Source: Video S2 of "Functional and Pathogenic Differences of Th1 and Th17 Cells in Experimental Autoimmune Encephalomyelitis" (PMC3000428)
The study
The authors grow T cells from 2D2 mice, whose T cell receptor recognises the myelin protein MOG, polarise them into Th1 or Th17 cells, and compare their behaviour in mice and in culture.

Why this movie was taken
It is part of the co-culture tests of T cells with astrocytes. Primary astrocytes from newborn beta-actin GFP mice (green) were irradiated, plated, and stimulated with IFN-γ and TNF-α before freshly activated T cells were added with MOG 35–55 peptide. The T cells are not described as labelled. Three panels, left to right: astrocytes only, + Th1 cells, + Th17 cells, all with isotype control antibody (the control for an MHC class II blocking antibody). Fluorescence time-lapse; the related figure gives 10× magnification; no scale bar. The printed clock runs from 11 to 48 hrs. The caption says imaging was every 30 min, but 38 frames over this span suggest about 1 h per frame.

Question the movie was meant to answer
What happens to the GFP-positive astrocytes over time in each of the three conditions, and does it differ between them?

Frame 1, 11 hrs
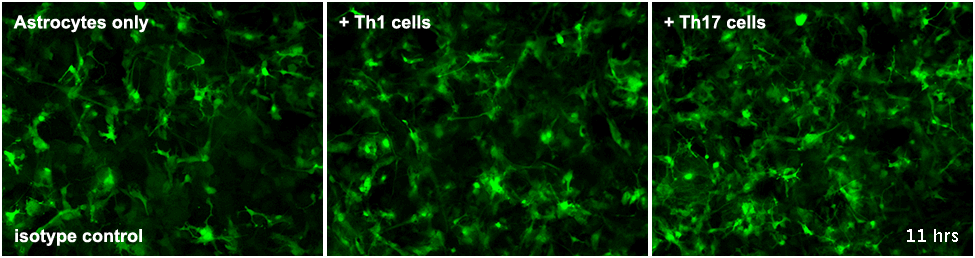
Astrocytes are set up here as antigen-presenting cells for myelin-specific T cells. IFN-γ and TNF-α are known to induce MHC class II on astrocytes, which can then display MOG 35–55 to the 2D2 receptor. The isotype antibody should leave that contact open. Recognition could make Th1 cells release mainly IFN-γ and Th17 cells IL-17, and either type might also injure the presenting cell. Irradiation limits astrocyte division, so lost cells should not be readily replaced. The T cells are unlabelled, so we can read only the astrocytes' response: GFP fills living cells, reporting their shape, and should leak out if their membranes rupture.

At 11 hours, astrocytes in all three cultures still form a spread, interconnected layer. Flat, dim cells lie beneath brighter ones with long, branched processes; since the actin promoter is not astrocyte-specific, some of these may be other glia. Gaps already exist without T cells. The Th17 culture looks the most densely covered, so each culture is best compared with its own start.

In the Th1 culture, extended processes persist beside a few compact, bright bodies and a cell with dark, vacuole-like holes. These may be stressed cells, but similar bright bodies occur in the astrocyte-only culture, so T cell damage cannot be inferred yet.

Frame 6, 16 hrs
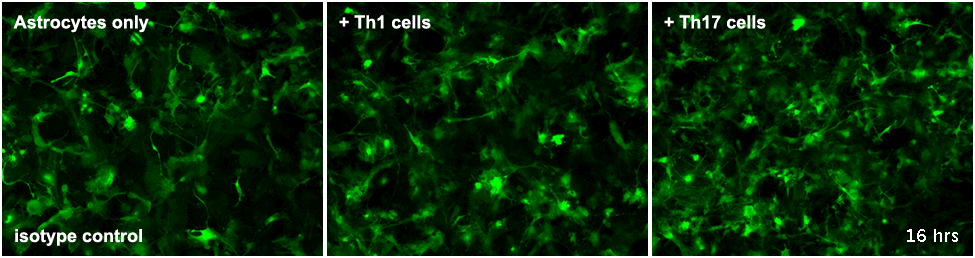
The astrocyte layer is holding in all three cultures, and most of the change comes from a motile minority of cells crawling over it. Without T cells, a crescent-shaped cell bordering a gap and a large rounded cell keep their place and form for five hours, while brighter branched cells shift and reshape from hour to hour, some drawing into compact bodies and spreading again. Such rapid actin-driven remodelling suggests microglia or glial progenitors, both common in neonatal astrocyte preparations, but GFP cannot identify them. It also weakens my earlier reading of compact bright bodies as stressed cells, since rounding here can be reversible.

In the Th1 culture, a bright ragged cell spreads at 15 hours, and compact lobes occupy that spot by 16. This could be motility or early injury. The Th17 culture stays densely covered, its fine processes rearranging. Neither T cell type has yet caused clear astrocyte loss; recognition and cytokine release could be under way unseen.

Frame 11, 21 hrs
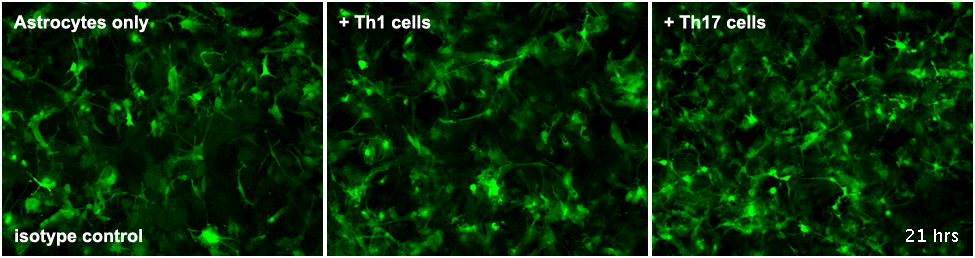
The sessile astrocyte layer still holds in all three cultures, while branched cells patrol it, most conspicuously in the Th17 culture. There, a bright, spiky cell at the edge of a gap stretches, branches and becomes star-shaped by 21 hours. Nearby, a stalked cell barely moves. Such turnover of protrusions within an hour requires living, energised cells, so it argues against injury; microglia remain a good guess. IL-17 or other T cell products might stimulate them, but similar cells also reshape without T cells, and hourly sampling makes identities uncertain.

In the Th1 culture, the compact lobes disperse into a few small bright bodies by 17 hours, and from 18 to 21 a small curved cell with fine processes sits at their place. Their cell may have rounded up and respread, or it may have broken up and been replaced by a motile neighbour; the frames cannot decide. The adjacent bright cell meanwhile draws its body in around a long process. Neighbouring processes and the large bright cluster persist. Antigen-driven killing, if it has begun, has not yet produced a loss specific to either T cell type.

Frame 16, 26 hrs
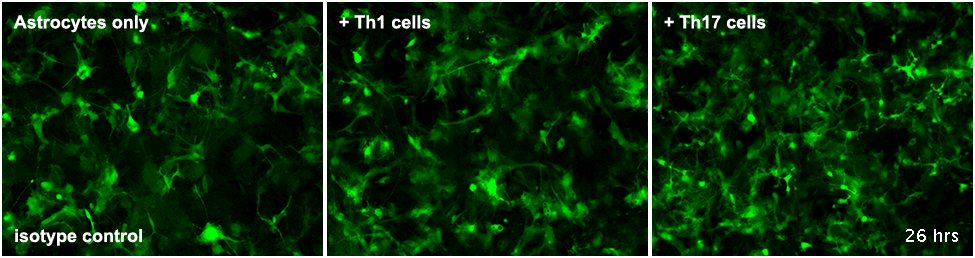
The layer is still intact 26 hours in, and antigen-loaded T cells have not produced a clear loss of astrocytes in either co-culture. In the Th17 culture, a star-shaped cell exchanges its arms every hour while its body advances toward a rounded, bright neighbour, reaching its edge by about 25 hours. This looks like migration powered by actin protrusion and contraction, and fits a microglia-like cell surveying its surroundings. The neighbour is still there at 26 hours, so contact has not visibly led to engulfment. A fibrous cell with a dark hole and a small ring-shaped one keep their places throughout, so such hollows need not signal imminent death.

In the Th1 culture, the long processes and large bright cluster persist, while smaller branched cells reshape. Without T cells, branched cells do the same over a stable layer, so this motility is not T cell-dependent. T cells may already be releasing cytokines, but any injury remains below what GFP reports.

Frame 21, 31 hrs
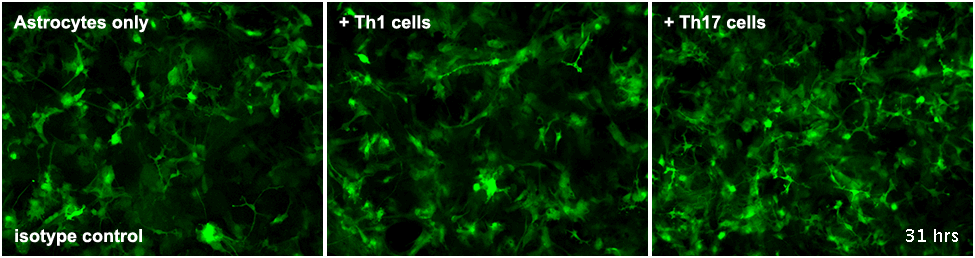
The Th1 culture's astrocyte layer has begun to part, the first change not matched in the other two cultures. A gap near its lower edge, still bridged by dim cover at 26 hours, empties from about 27 and roughly triples in area by 31, while cells beside it are drawn into smooth bands along a rounded rim. Gaps in the astrocyte-only layer keep their size, so uneven coverage alone does not explain this. A smooth, widening opening suggests a sheet under tension losing local anchorage; a cell dying there could have started it. Total cover has not fallen. The large bright cluster persists, and a slender branched cell becomes distinct near the long process.

Without T cells, motile cells keep remodelling over a steady layer. A teardrop-shaped cell becomes lobed, elongates, swings around and ends compact with a thin tail, staying close to the same neighbours. Nearby, a cell whose curved processes enclose a ring-like space at 27 hours parts them by 28, and its bright body stays put with fine radiating arms. This actin-driven probing still suggests microglia. In the Th17 culture, the star-shaped cell leaves its rounded neighbour, which remains, and moves out toward the field's edge over dense cover. No Th17-related injury is detectable by GFP.

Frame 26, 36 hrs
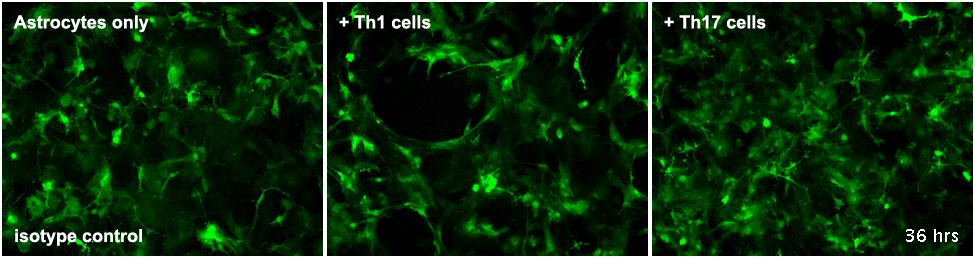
The Th1 culture's tearing now spreads from the lower gap to a second, larger opening, and cover begins to fall. Between 33 and 34 hours, a round hole opens where cover was already thin; it grows only about a tenth by 35, then more than doubles by 36. Neighbours are displaced outward and drawn into smooth, curved bands along its rim. A thin strand that still spanned it at 34 hours has snapped by 35, leaving a short stub on the upper rim, just before the abrupt widening. This looks like a contractile sheet recoiling after losing anchorage, so most of the cleared area probably reflects retraction rather than cell-by-cell killing.

The lower gap doubles over these five hours, and others open near the culture's far edge, so anchorage is failing at several sites. Local injury by Th1 cells or weakened matrix adhesion could be the trigger. A spindle-shaped cell nearby rounds up and becomes lobed, possibly dying, but rounding has been reversible here.

The astrocyte-only and Th17 layers show no such tears and keep remodelling, so the effect appears Th1-specific so far, in one field per condition.

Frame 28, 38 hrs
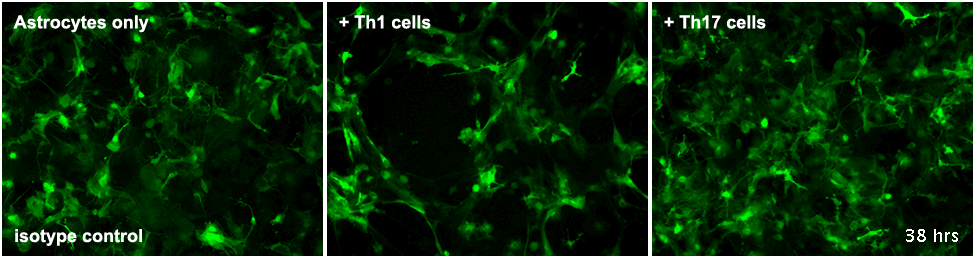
The Th1 culture's torn sheet is still shedding tension, and it gives way in a step rather than steadily. Between 36 and 37 hours the band that formed the hole's lower rim is lost, and the opening spreads down to the large bright cluster. The cells along one flank are drawn into straight, parallel strands, as expected when fewer attachments carry the same actomyosin pull. By 38 hours the main hole changes little, but the side of the lower gap withdraws into a dense clump, so failure is passing to neighbouring attachments.

This supports retraction, since much of the GFP is gathered into strands and clumps rather than lost. Some death is still possible: rounded cells sit along the rim and a few small bodies lie in the cleared area. Meanwhile, an elongated cell beyond the hole becomes star-shaped and extends new arms, so Th1 conditions are not disabling every cell.

The astrocyte-only and Th17 layers remain continuous, with only their branched cells remodelling.

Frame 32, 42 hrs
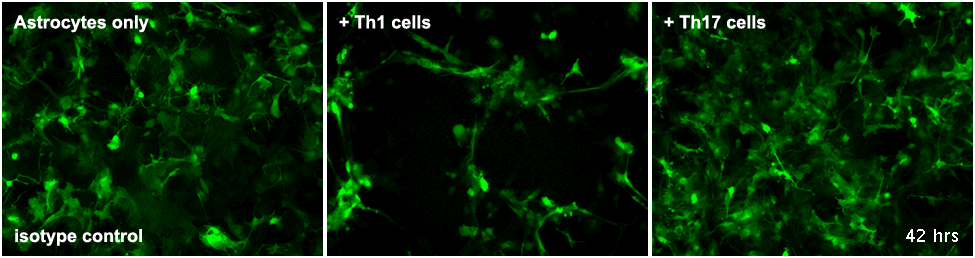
The Th1 culture's astrocyte sheet is collapsing into a sparse net of cords joining clumps, and the cords themselves are now failing. A second large opening develops beside the first as the thin cover between two clumps withdraws. By 41 hours one taut, slender strand bridges it; by 42 the strand is gone and the clumps face each other across empty space. In the same hour the cord along the first hole's lower side is lost too, so that hole joins the lower gap and its cleared area nearly doubles. Only about two-fifths of the starting cover remains. Tension concentrated on the last attachments probably makes each break overload the next.

Cell injury now looks a larger contributor than I allowed earlier. A lobed cluster on the first hole's rim gives way to a smooth, swollen sphere by 39 hours, which stays round and GFP-filled through 42, possibly ballooning before membrane rupture. After the strand is lost, compact round bodies replace elongated cells in the lower clump, from recoil, death or both. Direct contact by Th1 cells could drive this, but the T cells are unseen.

A star-shaped cell survives nearby, and the astrocyte-only and Th17 layers stay continuous, with branched cells still remodelling.

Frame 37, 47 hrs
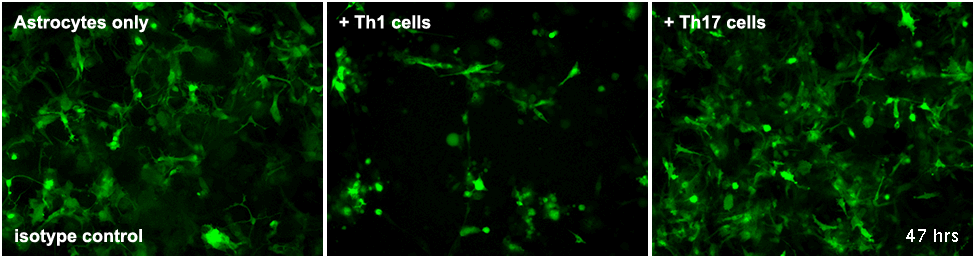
The Th1 culture's remaining net is breaking into islands, and the cells within them now look as if they are dying as well as detaching. The cord joining the two clumps at one edge thins by 43 hours and snaps by 44, leaving a faint thread. The cord above the central bright cluster has let go of the upper clump by about 44, ending in a blunt, free tip, and the one from the upper clump to the opposite edge is lost by 45. With tension released, the lower clumps do not respread. They break into round bodies and small beads that keep their GFP, which fits apoptotic fragmentation, perhaps through direct Th1 contact, though no death marker is present.

The swollen sphere stays intact for about eight hours, weakening my suggestion that it was close to rupture. Some spindle-shaped cells remain extended, so injury is uneven.

The astrocyte-only layer is stable. The Th17 layer is untorn but thinning: covered area falls from about 57% at 42 hours to 48% at 47, and several cells retract into teardrops and balls. This could be late, milder injury, or flat cells contracting as some did reversibly earlier.

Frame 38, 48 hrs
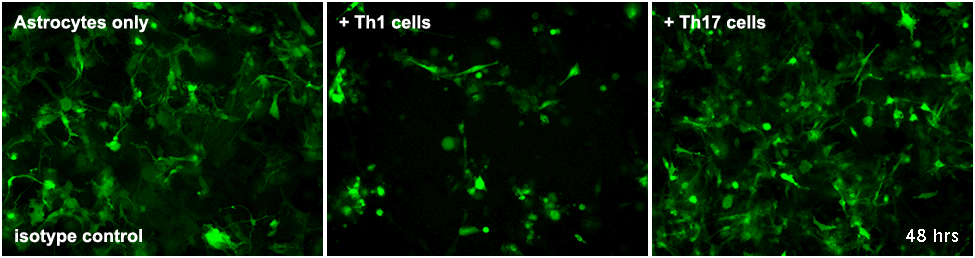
The Th1 culture's surviving islands are still contracting, and another link between them has failed. The slender strand below the central cluster, already thin at 47 hours, no longer reaches it, leaving a short stub on the next island. The cord above, which had lost its upper hold earlier, shifts so that its free, blunt tip lies lower, as expected if it is still shortening or drifting on a loose attachment. In the clump at the edge, cells draw in a trailing process and pack together, while a neighbour becomes a separate teardrop. Such shape changes require working actomyosin, so some cells remain alive among the rounded, beaded ones. The swollen sphere is still intact, and nothing recolonises the cleared ground.

The astrocyte-only layer stays continuous. The Th17 layer has not torn, but it thins further, to about three-quarters of its starting cover, with rounded cells scattered through it.

By 48 hours, then, only Th1 co-culture has destroyed the layer, leaving about a quarter of its starting cover, through retraction and probably death. In companion cultures from this study, Th1 supernatant leaves astrocytes in place and anti-IFN-γ does not save them, which favours the cells themselves over soluble factors alone. An MHC class II blocking antibody delays the collapse without abolishing it.

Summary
Cytokine-primed astrocytes can display MOG peptide to 2D2 T cells, whose contact or cytokines may then injure them. The T cells are unseen, so GFP reports only the responding cells. Until about 26 hours, all three cultures keep a largely static layer crossed by motile branched cells. In the Th1 culture, a small gap begins to widen from about 27 hours; a larger hole opens at 33–34 and widens abruptly by 36, its rim drawn into smooth bands. By 42 hours the layer is a net of taut cords joining clumps; by 48 it is scattered islands of round, beaded cells with a few still extended, and about a quarter of the starting cover. Early on, cells gather into bands and clumps, so contractile retraction probably opens the holes; later, fragmentation suggests death as well. Nothing refills the cleared ground, as expected of irradiated astrocytes. The astrocyte-only layer persists. The Th17 layer never tears, but from about 40 hours it thins to roughly three-quarters of its starting cover as some cells round up.

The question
The three conditions clearly differ. Astrocytes alone remain a connected layer that remodels locally. With Th1 cells, total cover matches the start until about 34 hours, although a gap is already widening, then falls to half by about 41 and a quarter by 48. With Th17 cells, the layer stays connected, with late thinning and rounding but no comparable collapse. The frames at 36, 42 and 48 hours show this best, against the similar layers at 11 and 21. The movie answers the question clearly for these fields, but only partly for mechanism: it shows one field per condition, carries no death marker, and cannot separate killing from detachment. A companion movie with MHC class II blocking antibody helps: its Th1 layer begins losing cover near 43 hours rather than 35 and keeps about half at 48, so recognition probably contributes, but blockade delays rather than abolishes the collapse.

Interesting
First, the Th1 layer fails in steps after a long quiet period. Slow injury may weaken adhesion until tension tears the sheet. I am fairly confident of retraction, less of its cause. In companion movies from the same study, Th1 supernatant leaves the layer in place, anti-IFN-γ does not rescue it, and holes still open with the caspase inhibitor ZVAD, so soluble IFN-γ or caspases alone seem insufficient. Blebbistatin with a live death dye could separate contraction from death, and labelled T cells would show whether contact precedes each tear.

Second, motile branched cells remodel hourly in all three cultures, including the one without T cells. They may be microglia, which in other work make up most of the roughly 10% of non-astrocytes in such preparations (PMC9138960), or glial progenitors. Microglia could themselves present antigen or clear debris. The motility is clear, the identity a guess. Iba1, NG2 and GFAP staining after imaging, or microglial depletion, would test it.

Third, the late thinning and rounding in the Th17 culture could be delayed, milder injury. It is slight in the companion Th17 culture with MHC class II blocked, which hints at antigen dependence. In other work, 2D2 Th17 cells come to produce IFN-γ after transfer into mice (PMC7694901), so delayed Th1-like activity is possible. Confidence is low: this is one field, and rounding can be reversible. Longer imaging with a death dye and intracellular cytokine staining would help.

